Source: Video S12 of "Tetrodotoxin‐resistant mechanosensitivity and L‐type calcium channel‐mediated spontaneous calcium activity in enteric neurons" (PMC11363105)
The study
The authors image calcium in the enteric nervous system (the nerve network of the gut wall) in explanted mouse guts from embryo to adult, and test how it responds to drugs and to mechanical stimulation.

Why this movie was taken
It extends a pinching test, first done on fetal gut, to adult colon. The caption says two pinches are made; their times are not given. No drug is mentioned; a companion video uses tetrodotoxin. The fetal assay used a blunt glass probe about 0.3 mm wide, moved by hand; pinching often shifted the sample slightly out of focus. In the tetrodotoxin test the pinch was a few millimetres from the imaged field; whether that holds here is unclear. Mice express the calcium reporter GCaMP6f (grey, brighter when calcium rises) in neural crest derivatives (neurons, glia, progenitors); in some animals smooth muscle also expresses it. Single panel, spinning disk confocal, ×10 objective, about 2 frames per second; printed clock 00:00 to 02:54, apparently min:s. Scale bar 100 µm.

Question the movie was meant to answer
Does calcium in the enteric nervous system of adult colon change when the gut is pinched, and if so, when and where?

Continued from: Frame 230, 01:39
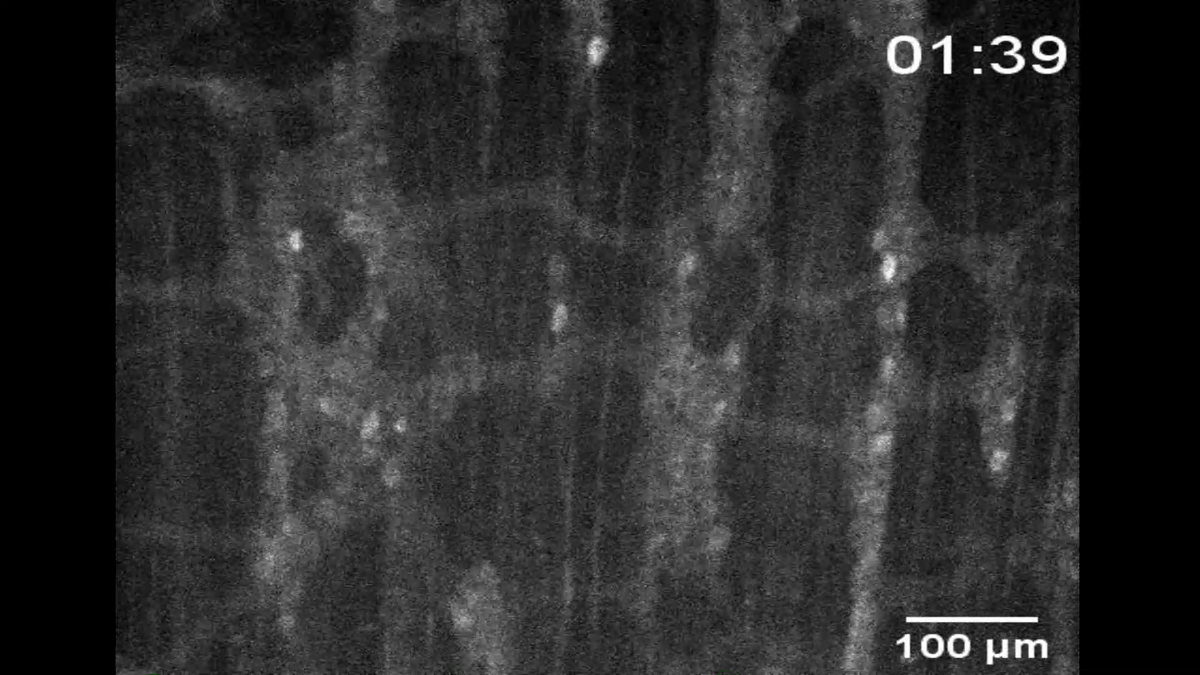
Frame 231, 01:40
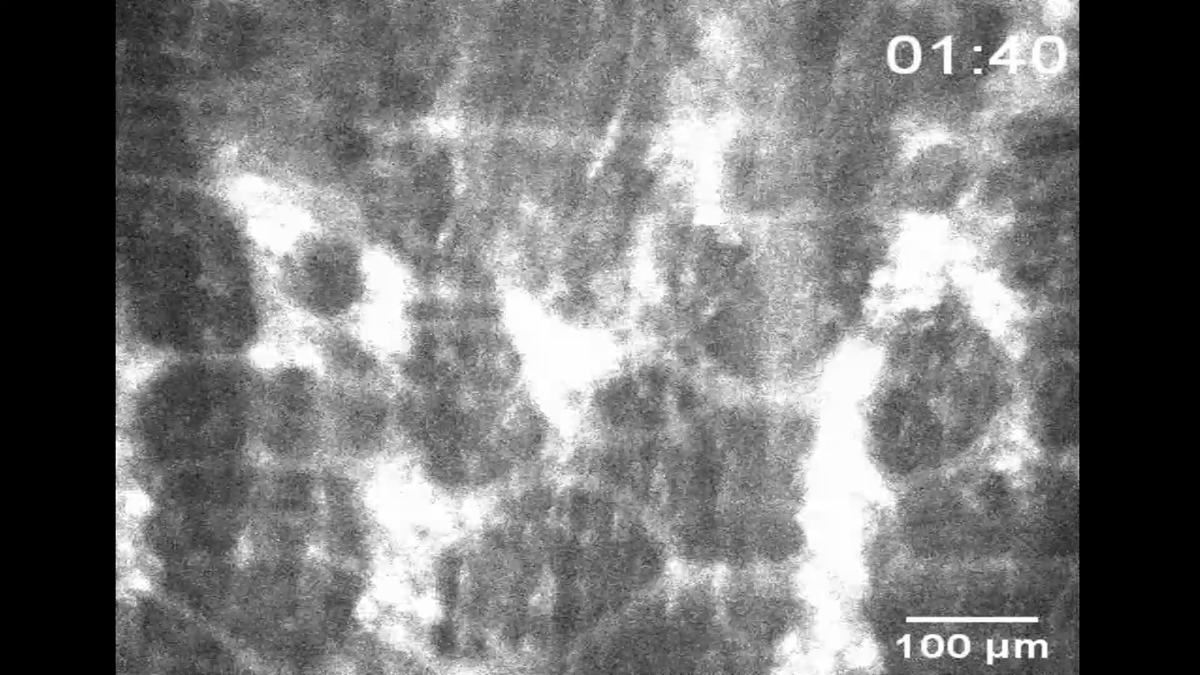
The second pinch most likely lands here: within about a second, signal surges across the field, far beyond the single-cell bursts just before. Whole ganglia saturate, so their cells merge, and connecting tracts stand out. A near-synchronous neuronal volley, driven by stretch-sensitive endings and perhaps synapses, could contribute; slow glial release alone would hardly be this fast. Yet meshes and ganglia brighten by about the same factor, some 2.7-fold before saturation, as in the 00:26 flash. Neural activity alone should favour ganglia, so muscle calcium, squeezing, refocusing or out-of-focus light probably adds much of the rise.

The wall is also strongly displaced and distorted, so most ganglia cannot be matched with those a second ago, and saturation may make ganglia look wider. This repeat of the 00:26 flash makes a chance event unlikely, but repeats its motion problem, so calcium entry is probable rather than proven. If these are the two pinches, the uneven strain at 00:58 was more likely muscle contraction than the probe. No direction of spread can be read.

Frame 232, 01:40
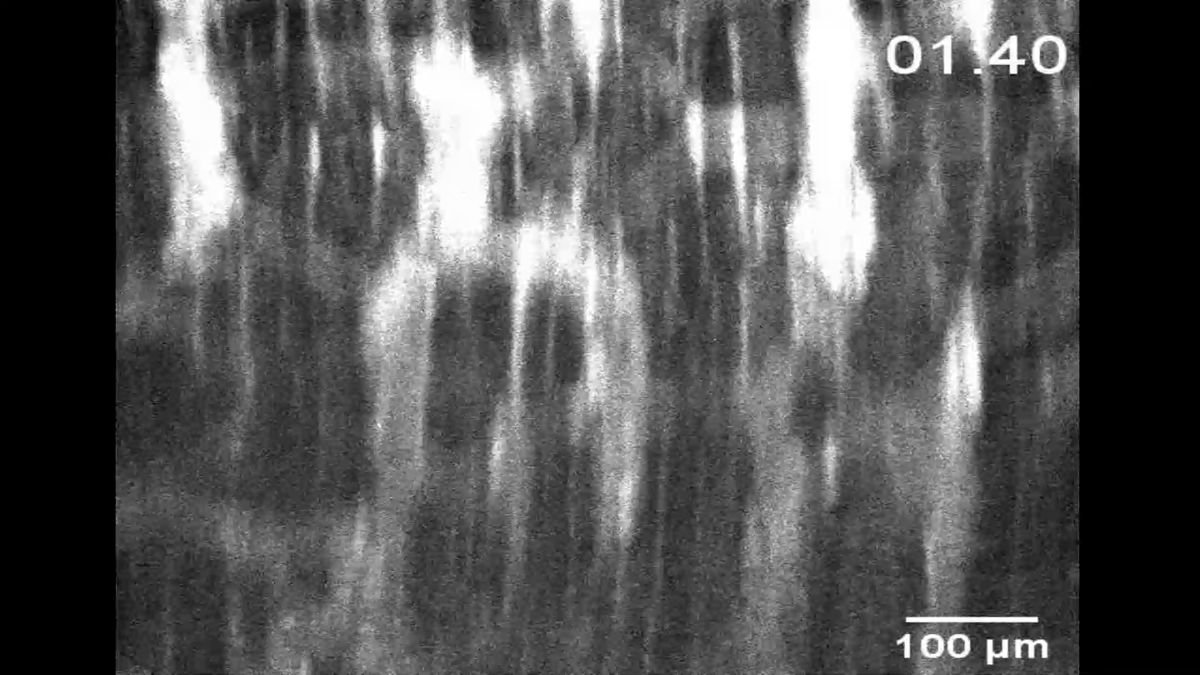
The second pinch is still moving the gut wall, and at least some ganglia stay strongly lit while it slides. Cell bodies are drawn into streaks of about 50–60 µm, so the tissue moves tens of micrometres within one exposure, roughly along the ganglia. Such speed fits push or recoil from the probe better than the slower to-and-fro swings before it, although a reflex contraction could add to it.

Three ganglion segments remain saturated in newly displaced tissue, consistent with a volley lasting at least half a second. Smearing along a ganglion's length dims it little, however, so this brightness does not prove calcium entry. The ganglia all turn dimmer at about the same level. Higher calcium on one side, tissue leaving focus, or regional differences in expression could explain this, and the smear hides which. The meshes darken quickly, perhaps because less out-of-focus ganglion light reaches them; a brief muscle calcium rise remains possible. No cell can be followed, and no spread can be read, until the wall settles.

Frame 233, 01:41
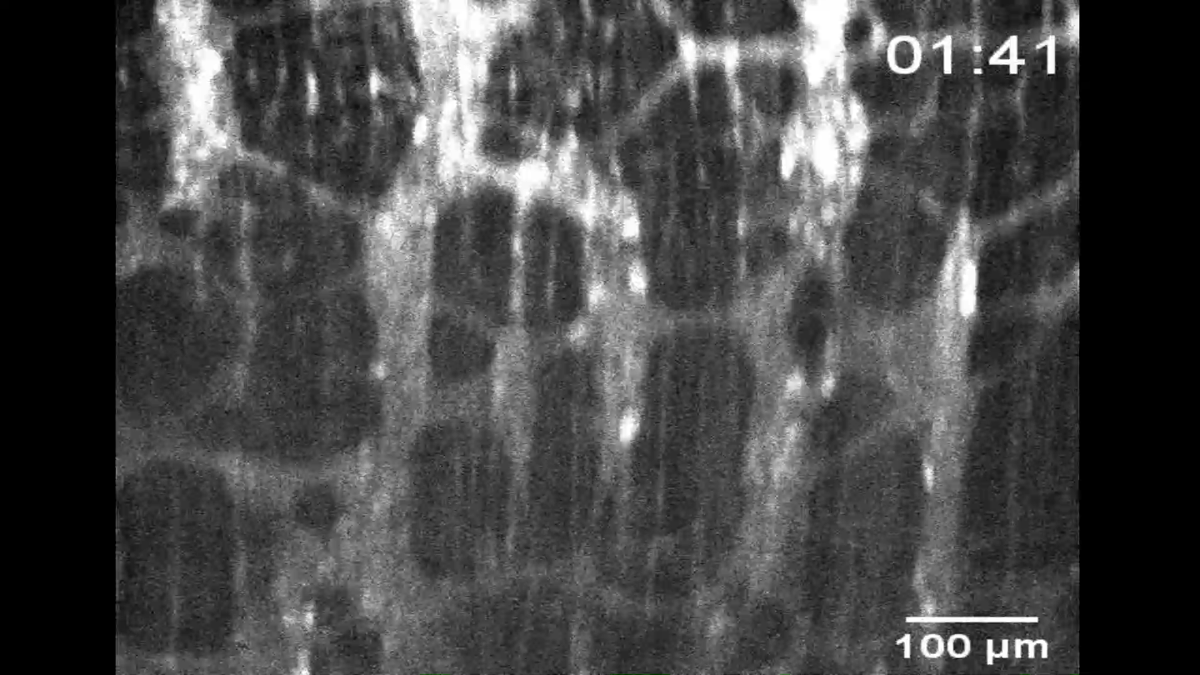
The second-pinch volley is already waning: ganglia saturated half a second to a second ago now resolve into separate bright cells. Sharper focus should make cells stand out more, so this drop probably reflects calcium being cleared after a short neuronal burst, though release of squeezed tissue could contribute. A few cells remain very bright, notably at the top of the paired meshes and along their flank, but without a matched baseline they could be firing or simply bright at rest.

The tissue has slid about 50–65 µm along the ganglia and slowed enough to show cells. The bright-to-dim boundary travelled with it, and the edges of the dim ganglia become visible, so the boundary belongs to the tissue rather than to a plane of focus. Calcium may be higher toward the upper field, perhaps nearer the probe, although reporter expression or cell packing could differ there. That is a regional difference, not evidence of spread.

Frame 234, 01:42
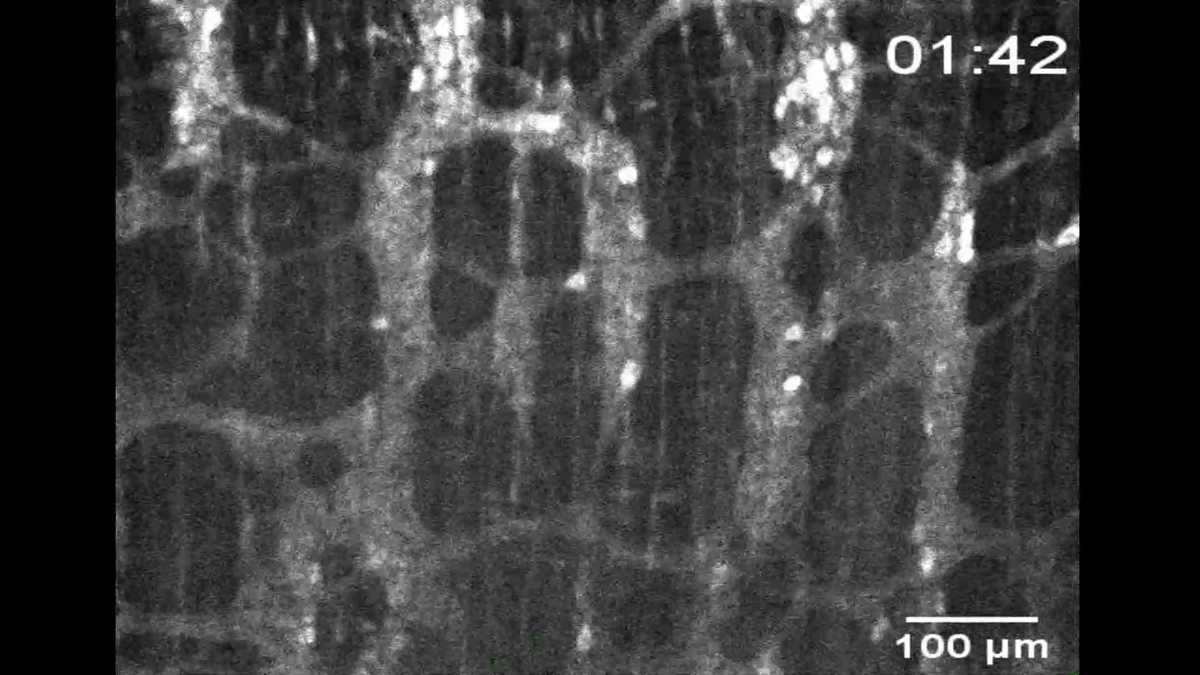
The volley keeps waning, but unevenly: the glow over the upper ganglia, tracts and fine strands falls, while many single cells stay strongly lit about two seconds after the second pinch. The slide slows, moving the tissue another 35–40 µm along the ganglia. The ganglion above the small mesh hole now resolves into a dense cluster of bright, rounded cell bodies, which fits many neurons still firing or clearing calcium, though some may be glia.

Two cells flanking the paired meshes can be matched across the shift: the upper stays bright and the lower dims. Below the hole, one cell dims while another close by brightens. Such differences between neighbours suggest individual calcium changes, although slower motion also sharpens cells.

The bright-to-dim boundary again travels with the tissue and has not advanced into the dim ganglia. These include the broad and narrow ganglia seen before the pinch, and they are about 20–25% brighter than then; the meshes are too, so illumination or focus at the new position could contribute. The far stronger signal above favours local recruitment, perhaps nearer the probe, over a spreading wave, but that region has no baseline and expression differences remain possible.

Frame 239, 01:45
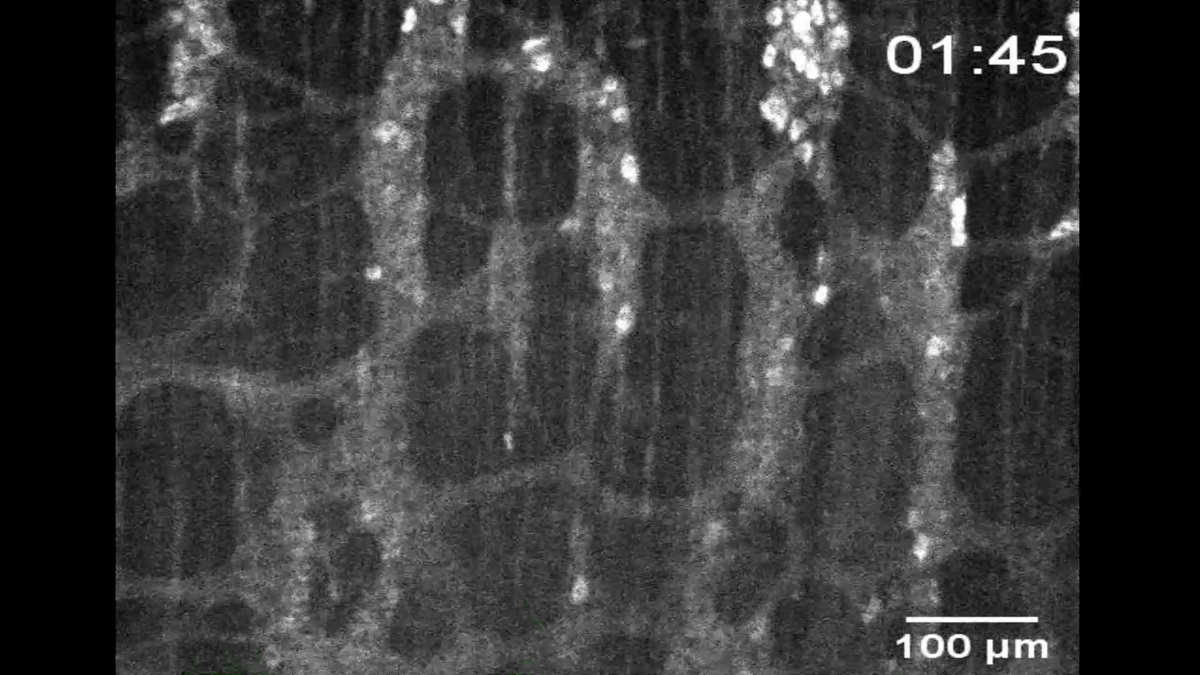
The synchronous volley gives way to asynchronous bursts in individual ganglion cells, about 2–5 s after the second pinch. Diffuse signal in the upper ganglia and tracts keeps falling, while cells switch on and off independently. Below the small mesh hole, one of two lit cells fades by 01:43 and the other by 01:45, just as a cell on the hole's far flank switches on at 01:44. The cell at the corner of the paired meshes dims and rebrightens within a second. Neighbours in the same plane change in opposite ways, so refocusing alone is unlikely; intermittent neuronal firing fits best, though glia are not excluded.

The dense cluster stays bright, some cells showing darker, probably nuclear, centres. Scattered responders also lie outside it, with no ordered spread.

The wall almost stops at 01:43, then the central and opposite-side ganglia move again, while those nearest the cluster's outer side barely shift. This restart weakens my simple probe-recoil reading and fits reflex contraction, though renewed probe movement remains possible.

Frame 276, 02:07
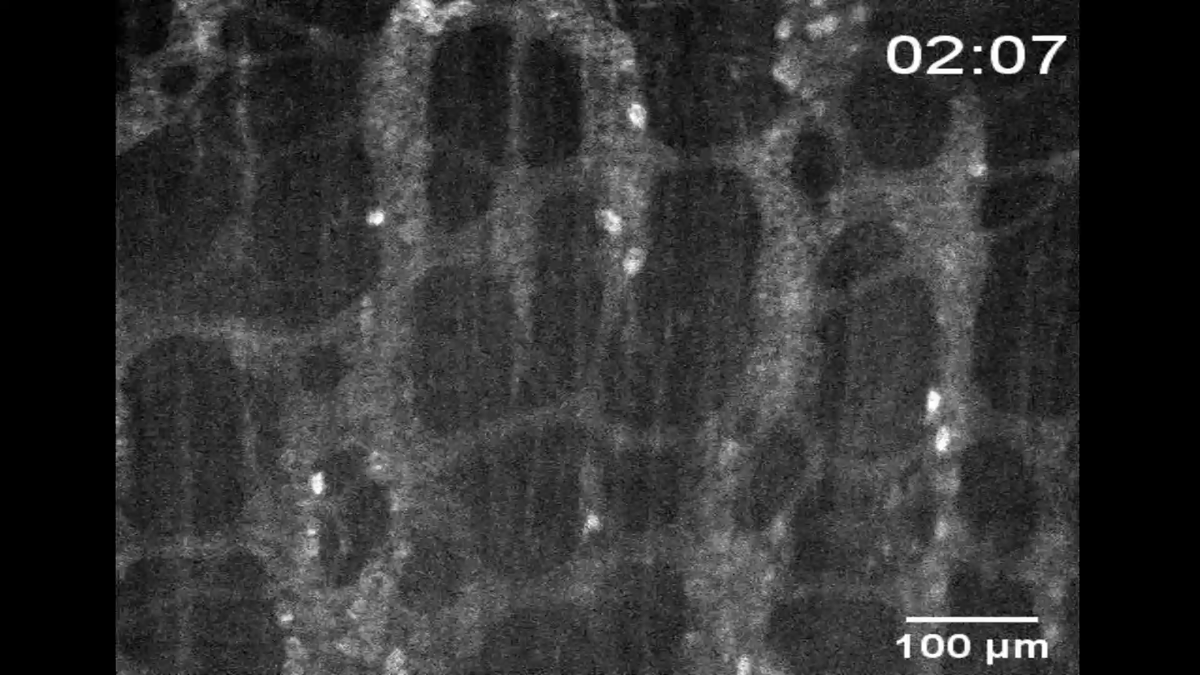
The regional response to the second pinch subsides over about 20 s, leaving asynchronous activity in scattered cells. The dense cluster above the small mesh hole stays bright until about 02:00, then dims markedly by 02:07. Part of it slides out of view and softens, but cells that remain also lose signal, so raised calcium, and not only strong expression, probably made this region bright.

The edge pair in the narrow ganglion is bright until 01:55, dim at 02:00, bright at 02:03 and mostly dim by 02:07, which suits intermittent neuronal bursts. Two touching cells below the small hole flash at 01:53. The cell beside the broad ganglion's hole, which fired after the first pinch, lights again from about 01:57 and is still lit. Beside the paired meshes, one cell joins a neighbour that was already bright before this pinch; of the pair lower in the narrow ganglion, one has been bright since the start. No front crosses the plexus.

The wall shifts 40–50 µm along the ganglia by 01:48, fitting recoil or contraction. It then contracts locally at 02:00 and again at 02:07, pulling the lower narrow ganglion about 20 µm or less each time while the broad ganglion moves less or oppositely.

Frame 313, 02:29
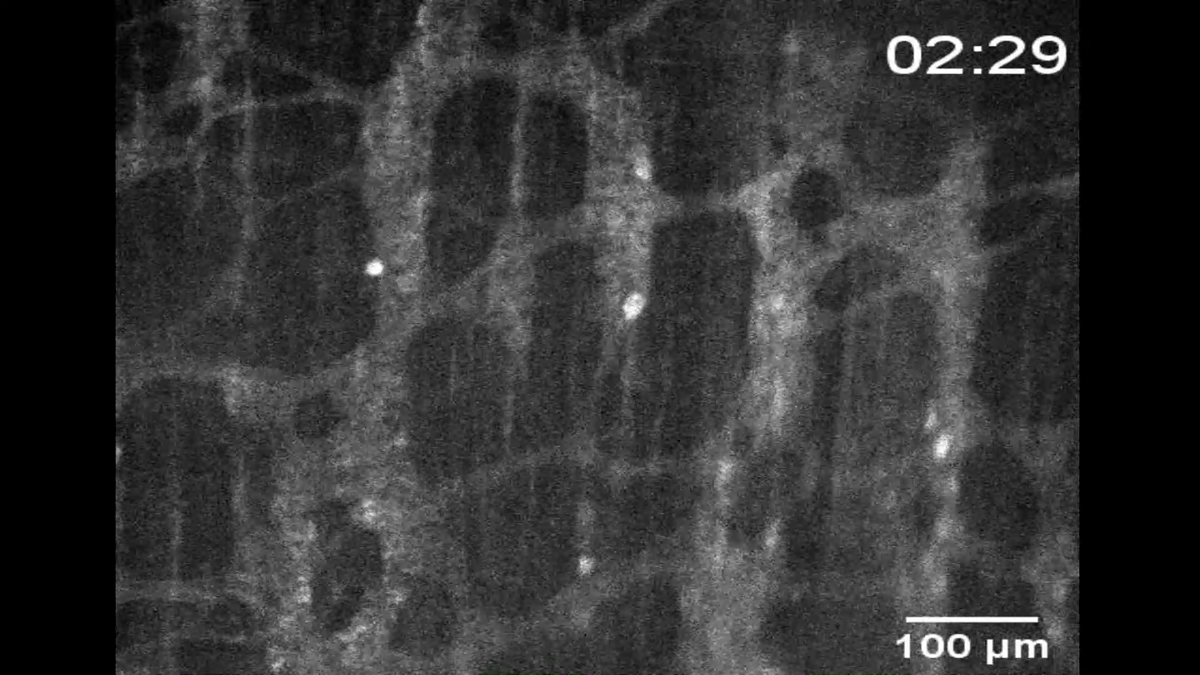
Scattered ganglion cells keep firing calcium one at a time, and then the wall contracts locally, 30–50 s after the second pinch. Below the small mesh hole, two touching cells that flashed at 01:53 light together at 02:14, are dim by 02:18, and fire again at about 02:22–02:24 before fading. The narrow ganglion's edge pair flashes at 02:10 and 02:16–02:18. Cells at the lower edge of the dense cluster still flash until about 02:25, so its activity outlasts its first decline. The cell beside the broad ganglion's hole stays lit from before this stretch to about 02:24. Of the two lit cells beside the paired meshes, one fades after 02:10 while its neighbour stays bright, as it was before this pinch. Steady neighbours argue against refocusing; brief signals fit neuronal bursts, while long ones could be sustained firing or glia. No volley or wave appears.

Between 02:27 and 02:29, the hole rounds up and the narrow ganglion's bright cell moves nearly 40 µm closer to it, about a sixth of their separation, while the broad ganglion merely slides. Such uneven shortening favours circular muscle contraction. The ganglion below the hole brightens diffusely, probably from defocus or squeezing; the cluster's loss at 02:29 is mainly defocus.

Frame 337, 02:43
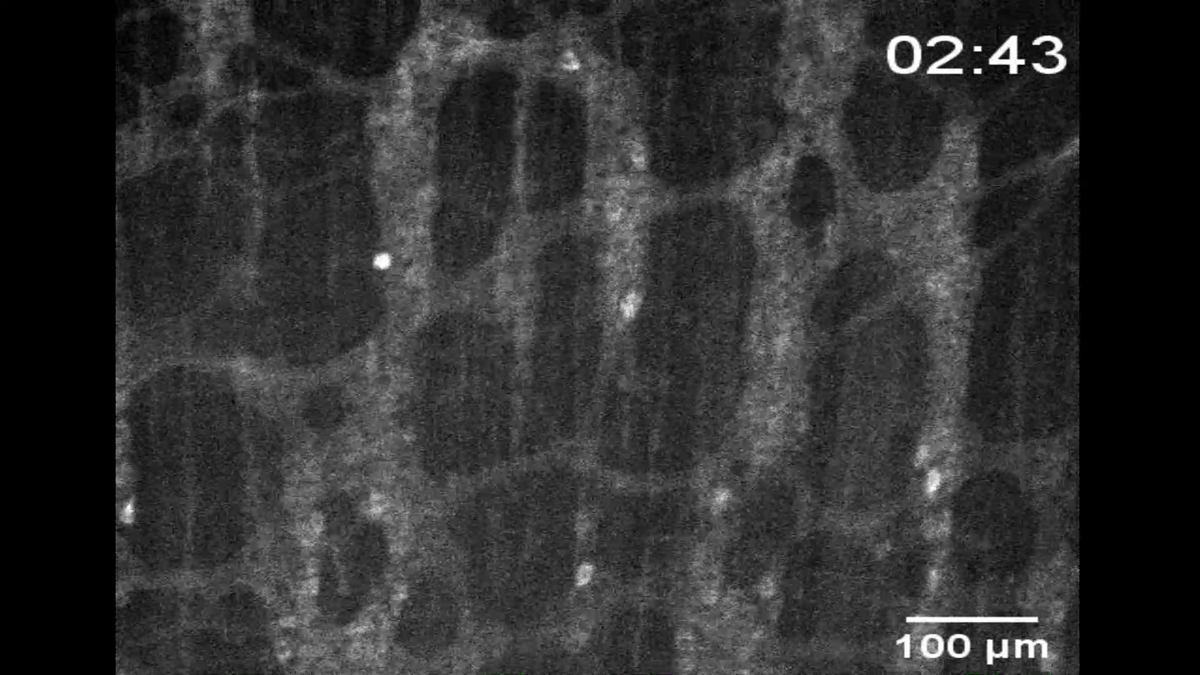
The local contraction peaks and then relaxes while single enteric cells keep signalling, about a minute after the second pinch. The narrow ganglion's bright cell first moves still closer to the small mesh hole, until at 02:30 their separation is almost 60 µm shorter than before the contraction. It then lengthens by about 50 µm, mostly by 02:36, and the hole elongates again. A twitch of about two seconds with slower return fits circular muscle, although handling is possible.

Calcium activity stays patchy. A cell at the lower rim of the broad ganglion's hole flashes at about 02:30 and fades over about 8 s, perhaps a burst with slow clearance or a glial response. A cell on the tract at the edge beyond the broad ganglion lights from about 02:37 and stays on. At 02:38 a cell low in the ganglion below the small hole lights modestly, with the wall nearly still; the narrow ganglion's edge pair flashes at 02:39 and 02:42. A short stretch of the bridge above the paired meshes flares from 02:38 to 02:42 and fades by 02:43, fitting a burst in neurons or fibres. No wave follows, and this could be residual or spontaneous activity.

The haze below the small hole clears by 02:31, before much lengthening, so defocus explains it better than squeezing.

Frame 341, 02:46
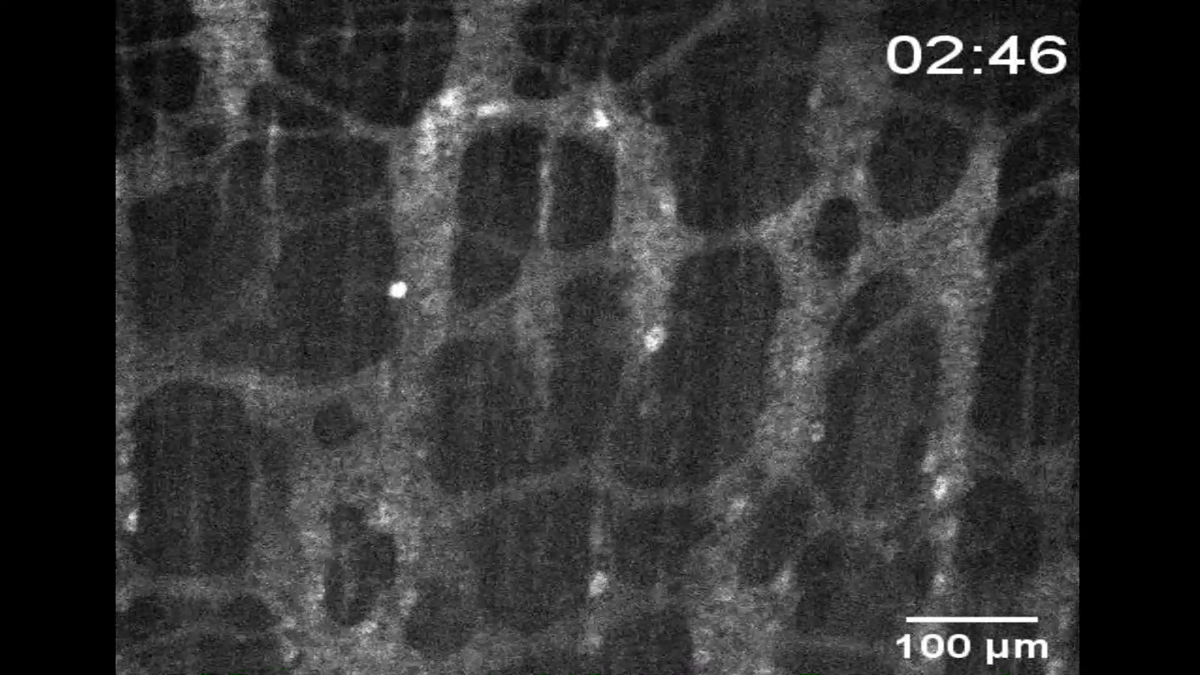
The gut wall shortens again, and a single enteric cell flashes just as the movement begins. Between 02:43 and 02:45 the bridge above the paired meshes moves about 45–60 µm along the ganglia, while cells lower in the field move only about 10 µm. That stretch therefore shortens by about a tenth, and it has begun to lengthen again by 02:46. Such uneven, quickly reversing strain fits a local circular muscle contraction, though a light touch by the probe is possible.

In the ganglion below the small mesh hole, one cell lights sharply at 02:44 and is only a dim ring about half a second later, its dark centre probably the nucleus. Its neighbours show no such flash, so a brief neuronal burst fits best. The same cell lit more weakly at 02:38 while the wall was nearly still, so it need not drive the contraction; it could be sensing it or firing independently.

The bridge and its flanking ganglia brighten most at 02:45 and fade as the wall relaxes. A modest local calcium rise is possible, but closer packing and sharper focus could also explain it. The surge stays far below the two presumed pinch flashes.

